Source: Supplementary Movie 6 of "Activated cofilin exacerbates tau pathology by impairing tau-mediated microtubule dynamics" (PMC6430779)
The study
The authors ask how the actin-severing protein cofilin relates to the microtubule-associated protein tau, using purified proteins, cultured cells, mouse neurons and brains, and the nematode C. elegans.

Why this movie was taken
It is one of three worm motility movies. Here a C. elegans carrying a wild-type human tau transgene (hdEx82) was fed bacteria (HT115) carrying RNAi against unc-60, the worm counterpart of cofilin. The companion movies show N2 control worms (Movie 4) and hdEx82 worms (Movie 5), both fed control RNAi (for RNAi feeding, the control is the empty L4440 vector). According to the methods, age-synchronized day-8 adults were moved to a fresh NGM agar plate, left for 30 min and recorded for 1 min at room temperature (about 22 °C); speed was measured in body lengths per second. The movie is a single panel with one worm in view, with no fluorescent marker described; the yellow-brown colour is not described as a signal. No clock or scale bar is printed, and the playback speed and the part of the recording shown are not stated.

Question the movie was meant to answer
How does a human-tau worm move on the plate when unc-60 is targeted by RNAi?

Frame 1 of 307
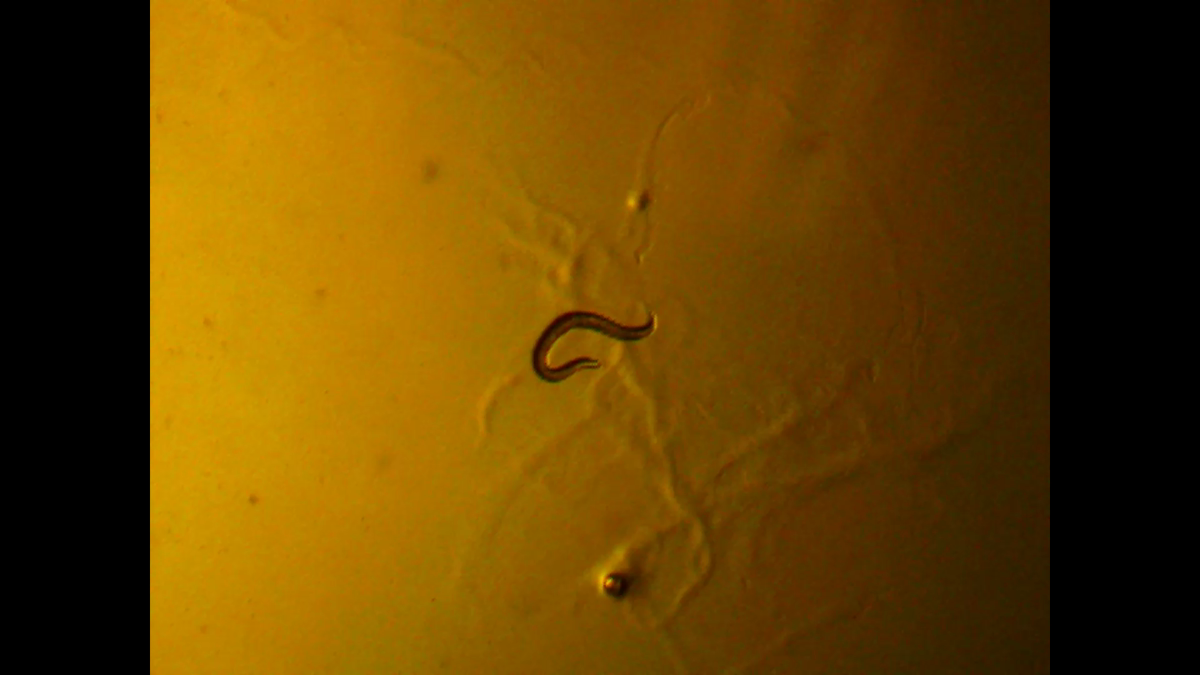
The nervous system and body wall muscle of an adult C. elegans are being tested together through crawling. Motor neurons excite muscle on one side of the body while inhibiting the opposite side, and bends travelling along the body push against the agar to drive the worm. Motor axons rely on microtubules for transport; human tau binds microtubules and, in other worm models, neuronal tau impairs movement. Cofilin severs actin and has been proposed to compete with tau for microtubules, so lowering UNC-60 might ease tau's effect. However, unc-60 also encodes a muscle isoform needed to organise actin in the contractile apparatus, and feeding RNAi often works poorly in worm neurons, so the knockdown could also harm movement or act outside neurons. No marker reports tau or UNC-60 here; motility is the only readout.

The worm now holds a deep hook-like bend through mid-body, with an opposite, shallower bend toward one end, so its muscles can shorten on alternate sides. This could be a forward wave, a reversal or a turn, and one still cannot separate them or reliably identify the head. Grooves in the surrounding agar or bacterial film probably record earlier crawling, but do not reveal its speed.

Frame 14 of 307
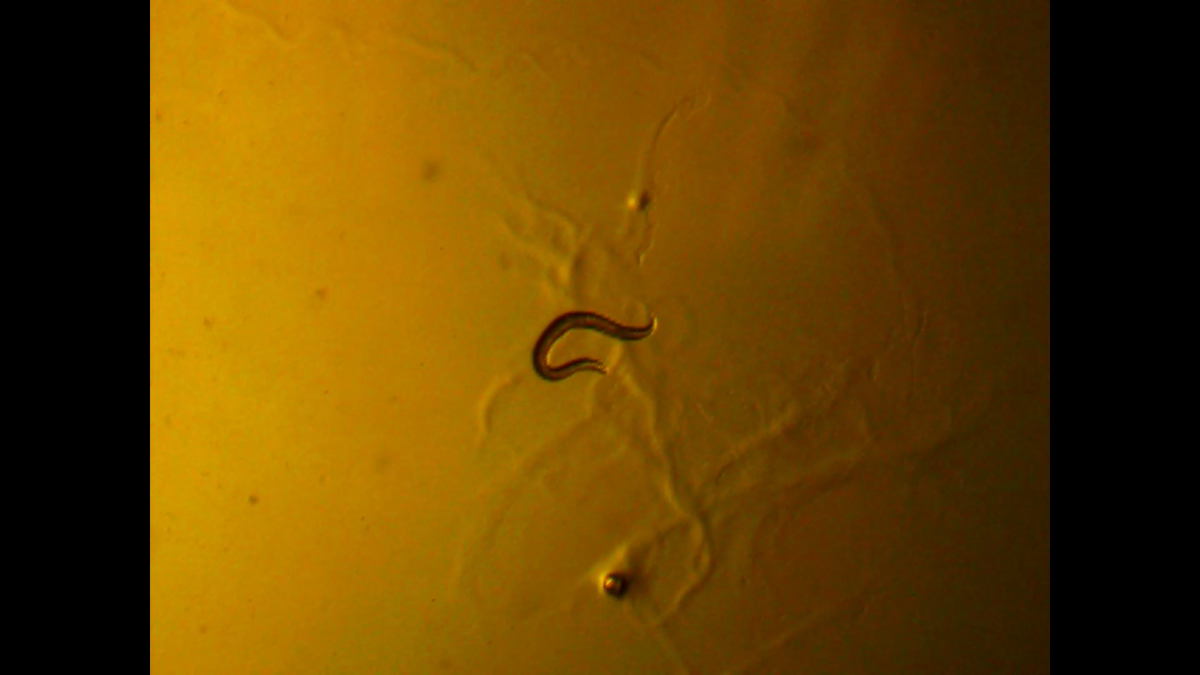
The worm is bending one end while its body just begins to edge along. The free end inside the hook has swung outward by about half a body width, curving its last segment the opposite way, so body wall muscle near that end has changed its balance of contraction between the two sides and neuromuscular control there still works. The hook keeps its place on the agar, but the body has slipped through it by perhaps a quarter of a body width, toward the swinging end. The gain is only one or two percent of a body length, so this could still be a local swing with some straightening.

This end is probably the head: it looks blunter and paler than the other, and in C. elegans dedicated head motor neurons swing the head. A tail flick is not ruled out. Weak motor drive, stiff or weak muscle in an old adult, or the slow start of a crawl could all give so small an advance, and so short a stretch cannot assign it to tau or to unc-60 knockdown.

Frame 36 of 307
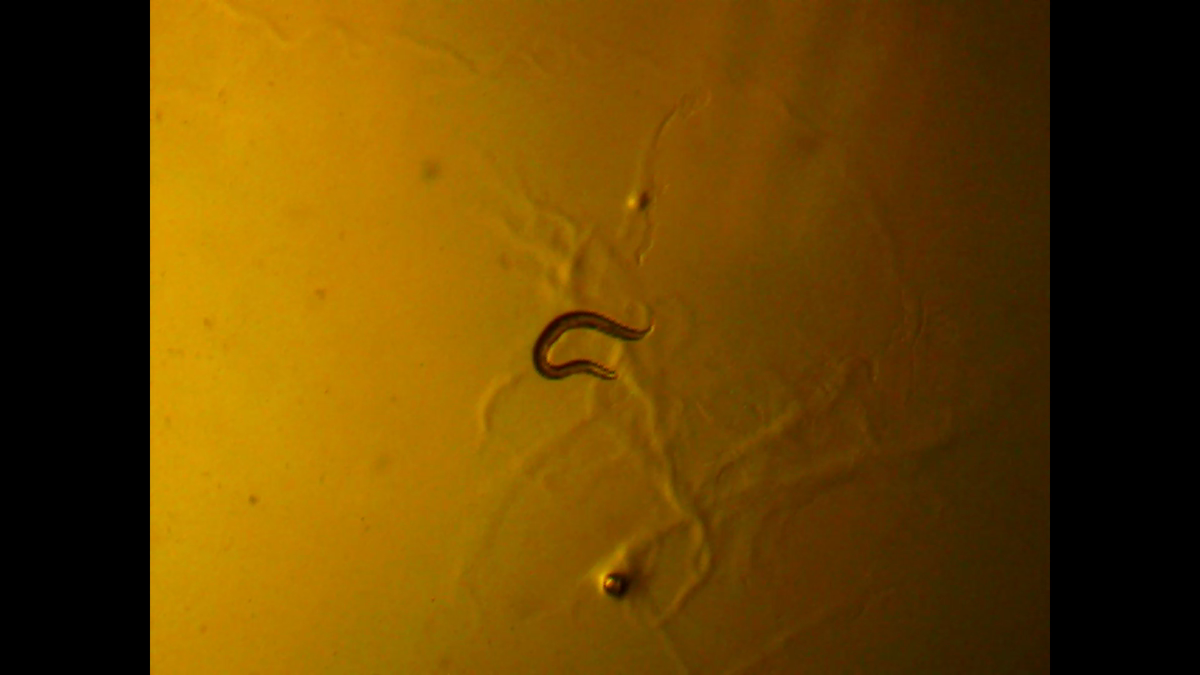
The worm is crawling slowly forward, sliding head first through its own hook. The end inside the hook, already the likely head, reaches out by a little over half a body width. The tapered opposite end draws in by a similar amount. Head and tail change together while the hook stays in place on the agar, so straightening at both ends does not explain it, and the head and tail assignment is firmer.

A bend that stays still on the agar while the body passes through it is travelling tailward relative to the body. The hook and the small counter-bend in front of it now both sit farther from the head than before, so contraction is being handed from one muscle segment to the next. In C. elegans, B-type motor neurons provide this coupling by sensing the bend of the segment ahead (PMC8560089). The wave is therefore propulsive, but the gain is only about a twentieth of a body length. Age, tau and altered muscle actin remain possible limits on its rate; this worm alone cannot show whether unc-60 RNAi helped or harmed.

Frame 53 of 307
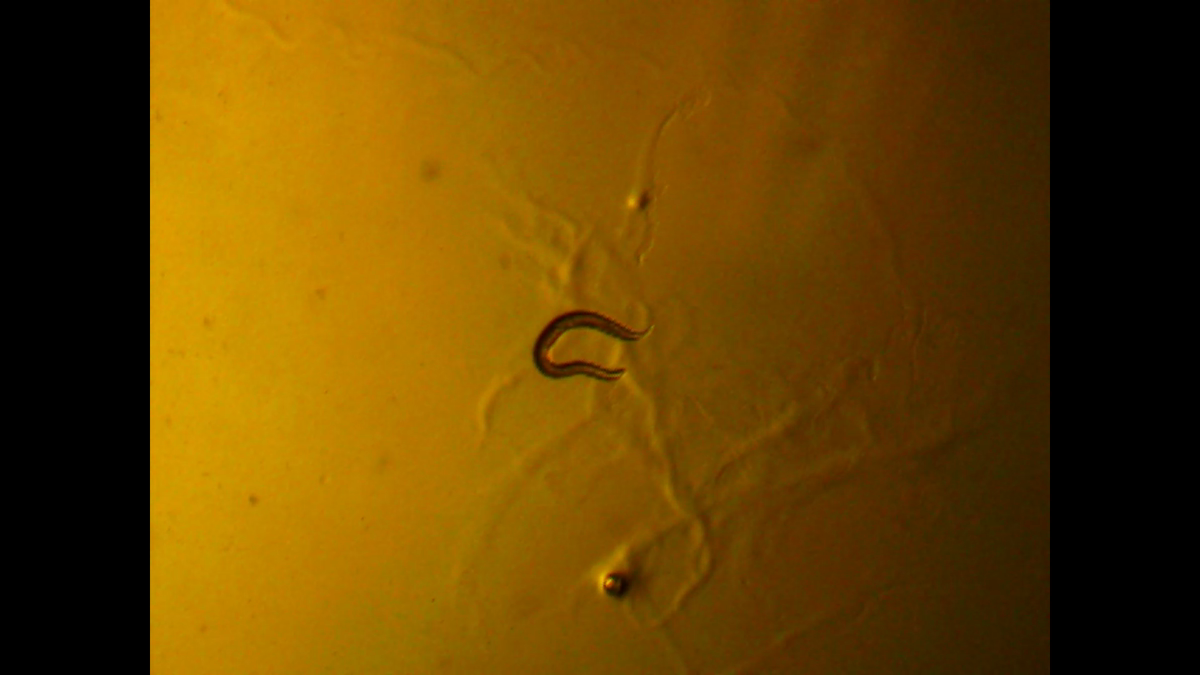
The head motor system is starting a bend in the opposite direction while the body keeps sliding forward. The likely head reaches out by about another half body width, and its tip, which had pointed out of the hook, curls back toward the tail side. Contraction near the tip has therefore probably shifted to the other side of the body, so head motor neurons and muscle can still alternate. The change builds gradually rather than as a quick flick.

The hook stays in place and the fine tail tip hardly seems to move, yet the thicker tail behind that tip draws in by about half a body width, matching the head. Inner landmarks of the body also slip steadily past the hook, so the worm is still moving along its own curve. The earlier counter-bend sits farther behind the head and is growing shallower as it travels. The new head bend is thus laid down in front of an older one, as forward crawling requires, although fading of the older bend may mean that it is weakly passed on. Neither point is specific to tau or unc-60 RNAi.

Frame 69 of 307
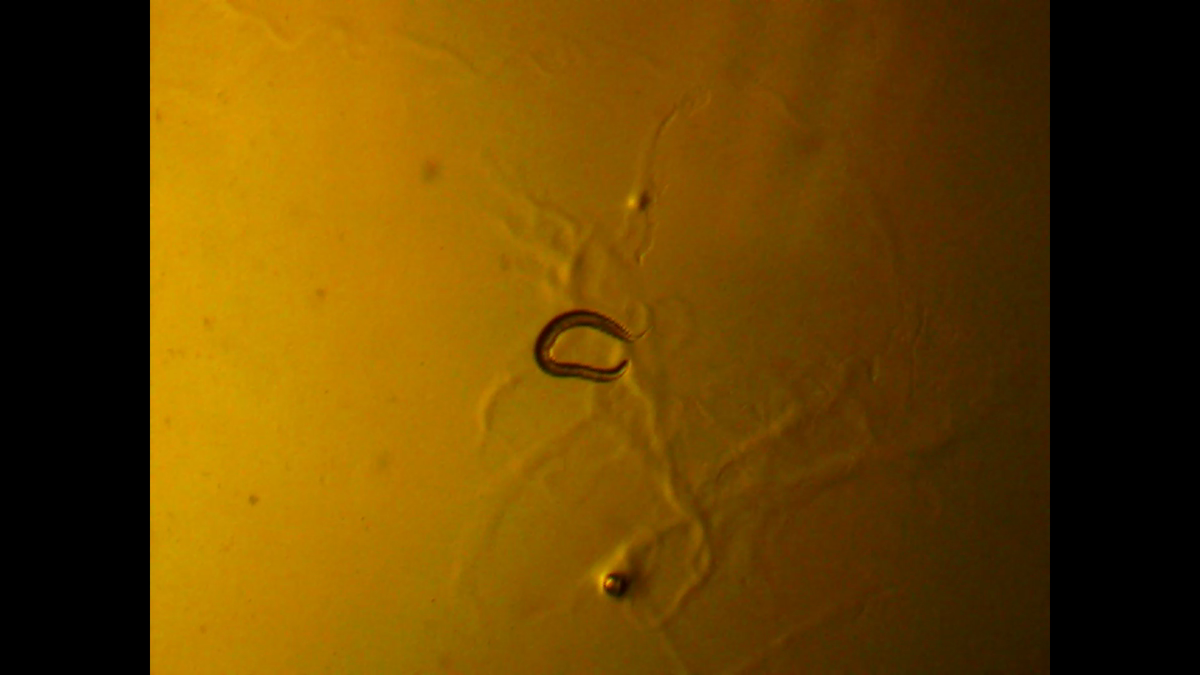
The likely head is completing its swing while the worm creeps on: the new bend deepens steadily and takes in more of the anterior body, until the tip points across the hook toward the tail. Head motor neurons and anterior muscle can therefore build and hold a contraction, not just twitch the tip.

This bend lies on the same side as the mid-body hook. The counter-bend between them has moved farther from the head as the body slid, but it has also flattened almost to straight, so it is dying out on its way tailward. At the other end the thick part of the tail has drawn in by about a third of a body width and slipped out of the posterior counter-bend, leaving only the fine tip trailing in that curve. Losing both counter-bends brings the body toward a closed C even though the worm is still advancing.

The fading anterior bend may mean that its contraction is weakly relayed to body motor neurons, or that muscle fails to sustain it. A sharp turn beginning is also possible. Tau, UNC-60 loss and age remain inseparable.

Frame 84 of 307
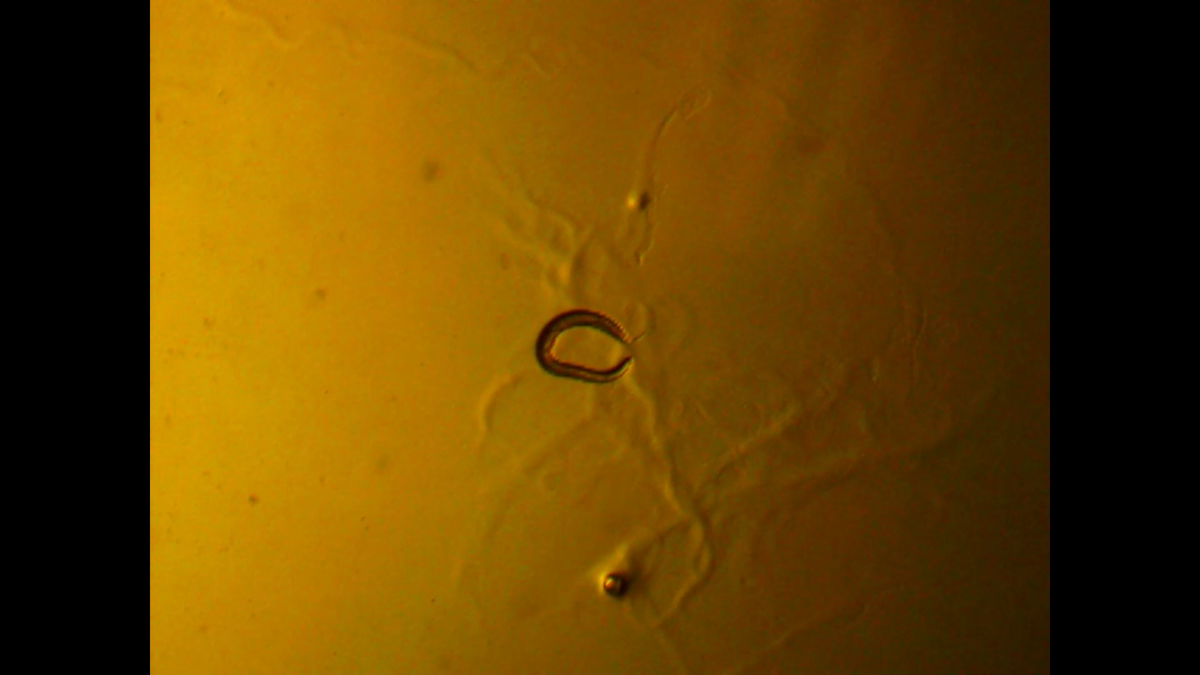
The worm has reached an almost closed C while still sliding forward. The last trace of counter-bend between head and hook has gone, leaving a nearly straight stretch there, and the bend at the likely head now lies farther back along the body and has opened into a broader arc as the tip nears the tail. The head bend is therefore travelling tailward in the ordinary way, which argues against a failure to relay the anterior rhythm.

The thick tail draws in by about a third of a body width and the head gains as much, with no pause as the body closes. The C thus arises because two bends on the same side, the old hook and the new head bend, are left without an opposite bend between them. Such a posture can precede a deep turn. It could also reflect weak drive on the opposite side: normally GABA motor neurons relax the muscle opposite a contraction, and the other side then takes over. Weakened axons or altered muscle actin could blunt that switch, but posture alone cannot show which.

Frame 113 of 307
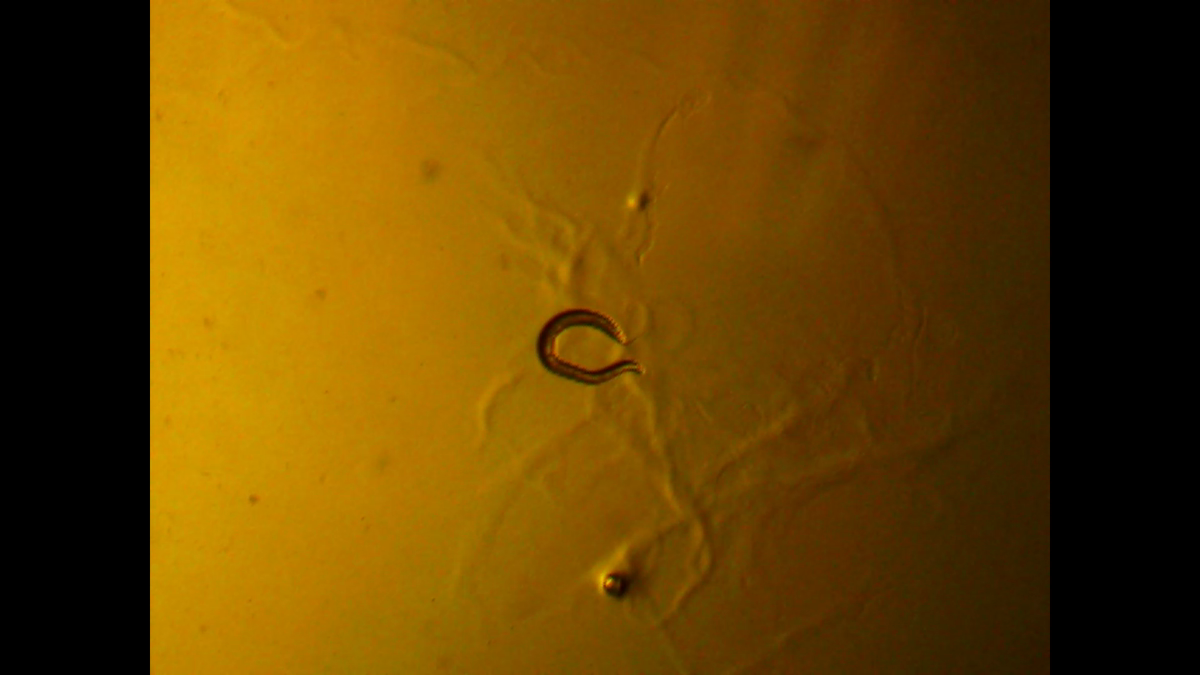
The head motor circuit has switched sides, and the worm keeps crawling forward behind the new bend. The likely head opens away from the tail early in the interval and gradually curls outward, recreating a counter-bend in front of the hook-side arc it had just made. That arc is now a distinct bend a little behind the head, so alternating contractions are being laid down in the head-to-tail order expected for forward crawling. The tail draws in by about half a body width as the head advances by the same amount, so the body is sliding along its own curve.

The closed C was therefore a phase of a head-swing cycle and not the start of a deep turn, and the switch between sides still works, at least anteriorly. The hook keeps its place on the agar, as a bend should when it grips and the body passes through it. Advance is steady but small, about a twentieth of a body length. Slow motor drive and weak aged or actin-altered muscle both fit, and neither identifies an effect of tau or unc-60 RNAi.

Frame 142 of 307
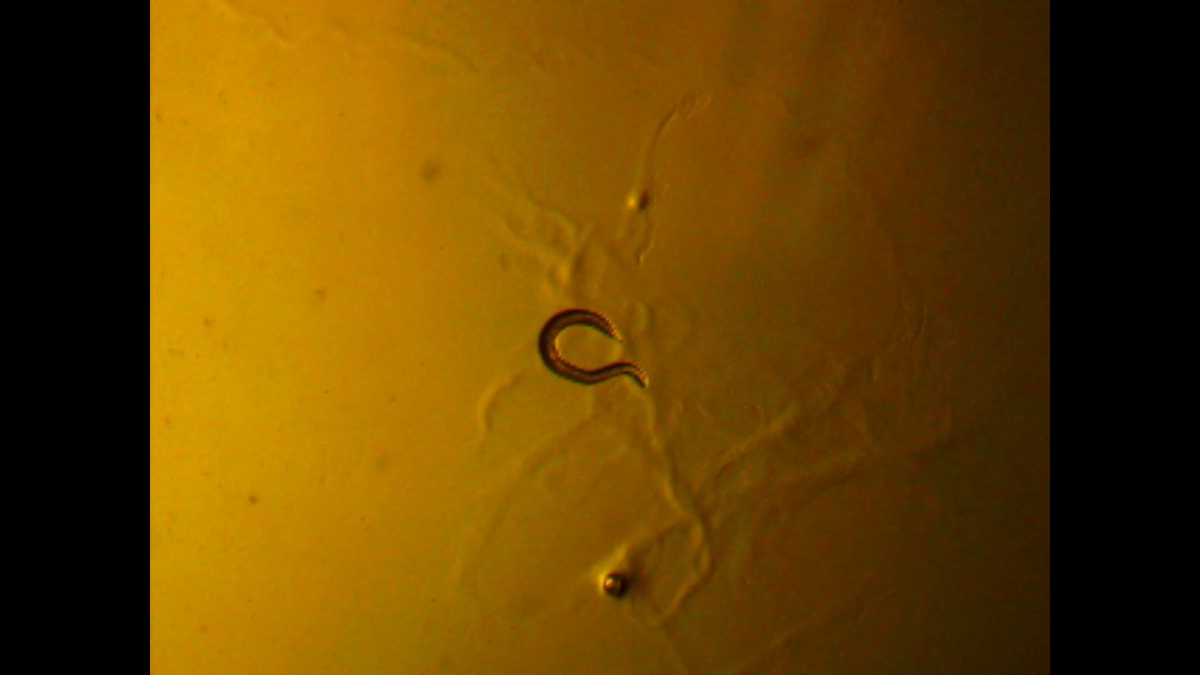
The worm keeps creeping forward, its head motor neurons and anterior muscle steadily deepening the new counter-bend. The head curls farther outward and the body advances by roughly half a body width, the head now pointing away from the loop, while the fine tail tip, which had stuck out past the body, draws in until it can no longer be made out. The thicker tail in front of it also withdraws by about half a body width, so loss of the faint tip from focus does not account for the match.

The bends stay almost still on the agar and travel tailward only relative to the body, so net displacement is the guide to propulsion. It is about a twentieth of a body length over this interval, much the same pace as before, and a little under a quarter since the clip began. The circuit can therefore coordinate forward drive, leaving its low rate unexplained: weak command drive, aged muscle, tau or UNC-60 loss all still fit.

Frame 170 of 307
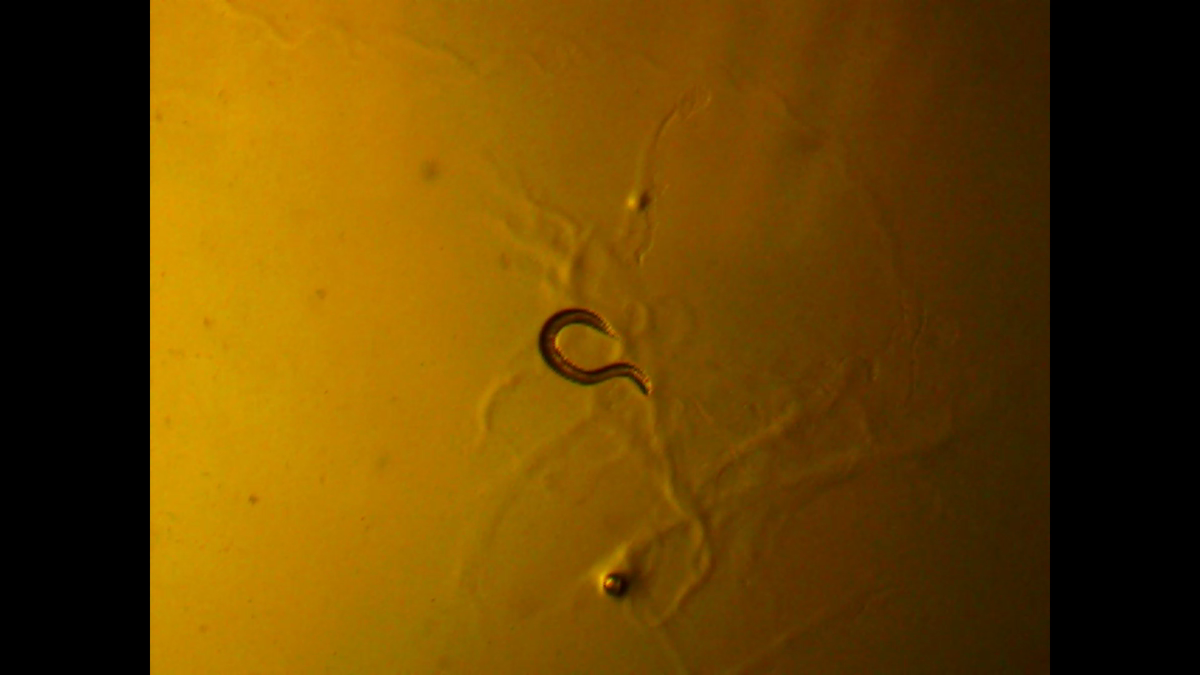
The worm is still driving slowly forward, and the evidence for true sliding is now better. The likely head advances by about half a body width and the tapered tail withdraws by a similar amount, while the mid-body hook and the anterior counter-bend stay almost fixed on the agar. Straightening at one end would not give this match, so the body is moving through its own bends, and motor neurons and muscle must be passing those contractions tailward along the body.

The head has also entered the near end of an existing groove, and its new bend is being held rather than reversed. On agar, a groove resists sideways slip and can guide a crawling worm, so part of this path may be set by the surface rather than by a new head swing.

Movement is steady but covers only a few percent of a body length. Coordination thus looks better preserved than speed, although unknown playback timing and a single worm prevent linking that to tau or to unc-60 RNAi.

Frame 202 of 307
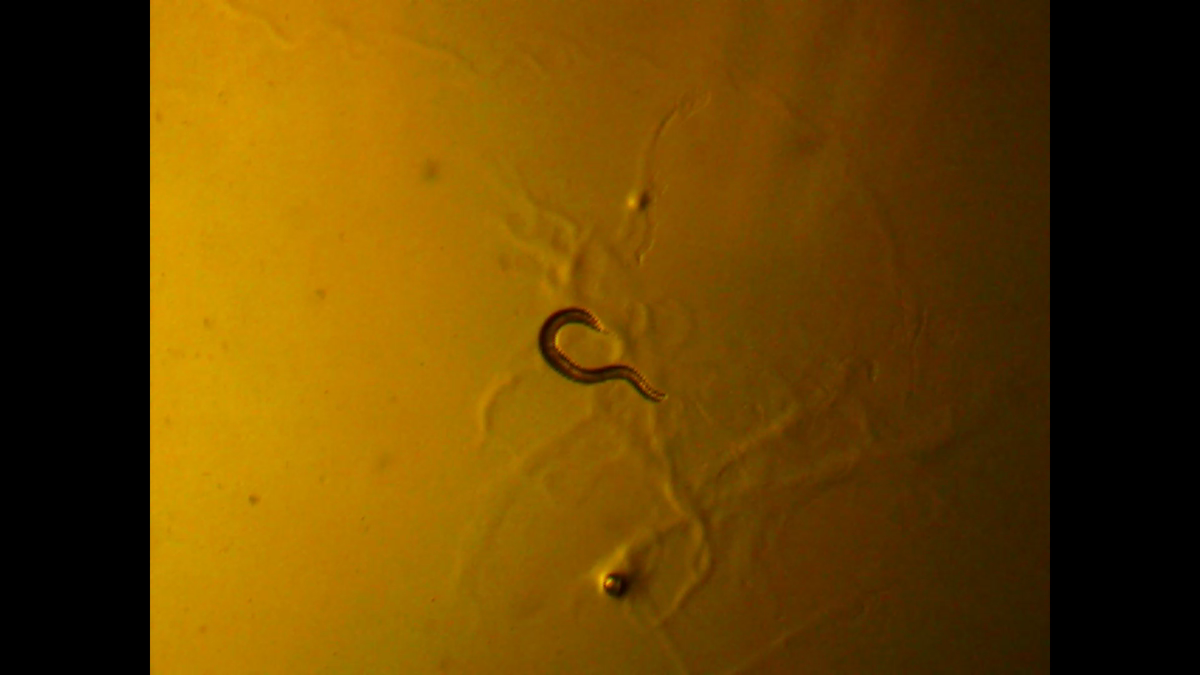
The worm keeps crawling forward, and its head motor circuit has switched sides again, starting the next bend of the wave. The likely head first curls a little deeper along the groove, then swings back out and across it, so its tip now bends to the same side as the mid-body hook. The counter-bend behind it persists, giving three alternating bends in head-to-tail order. The groove therefore guided the head less than I suggested, and the earlier hold was probably just one phase of a slow swing.

Meanwhile the tail withdraws by about two-thirds of a body width along the hook, leaving a faint track behind it, and the head gains a little more. The worm is thus sliding along its own path, which requires motor neurons and muscle to keep relaying contractions backward. Coordination is intact enough for propulsion. The gain is about a twentieth of a body length over this interval, but these small steps now add up to roughly 0.3 body length since the clip began. Slow rhythm generation or weak muscle could limit the pace; tau and unc-60 RNAi remain unresolved.

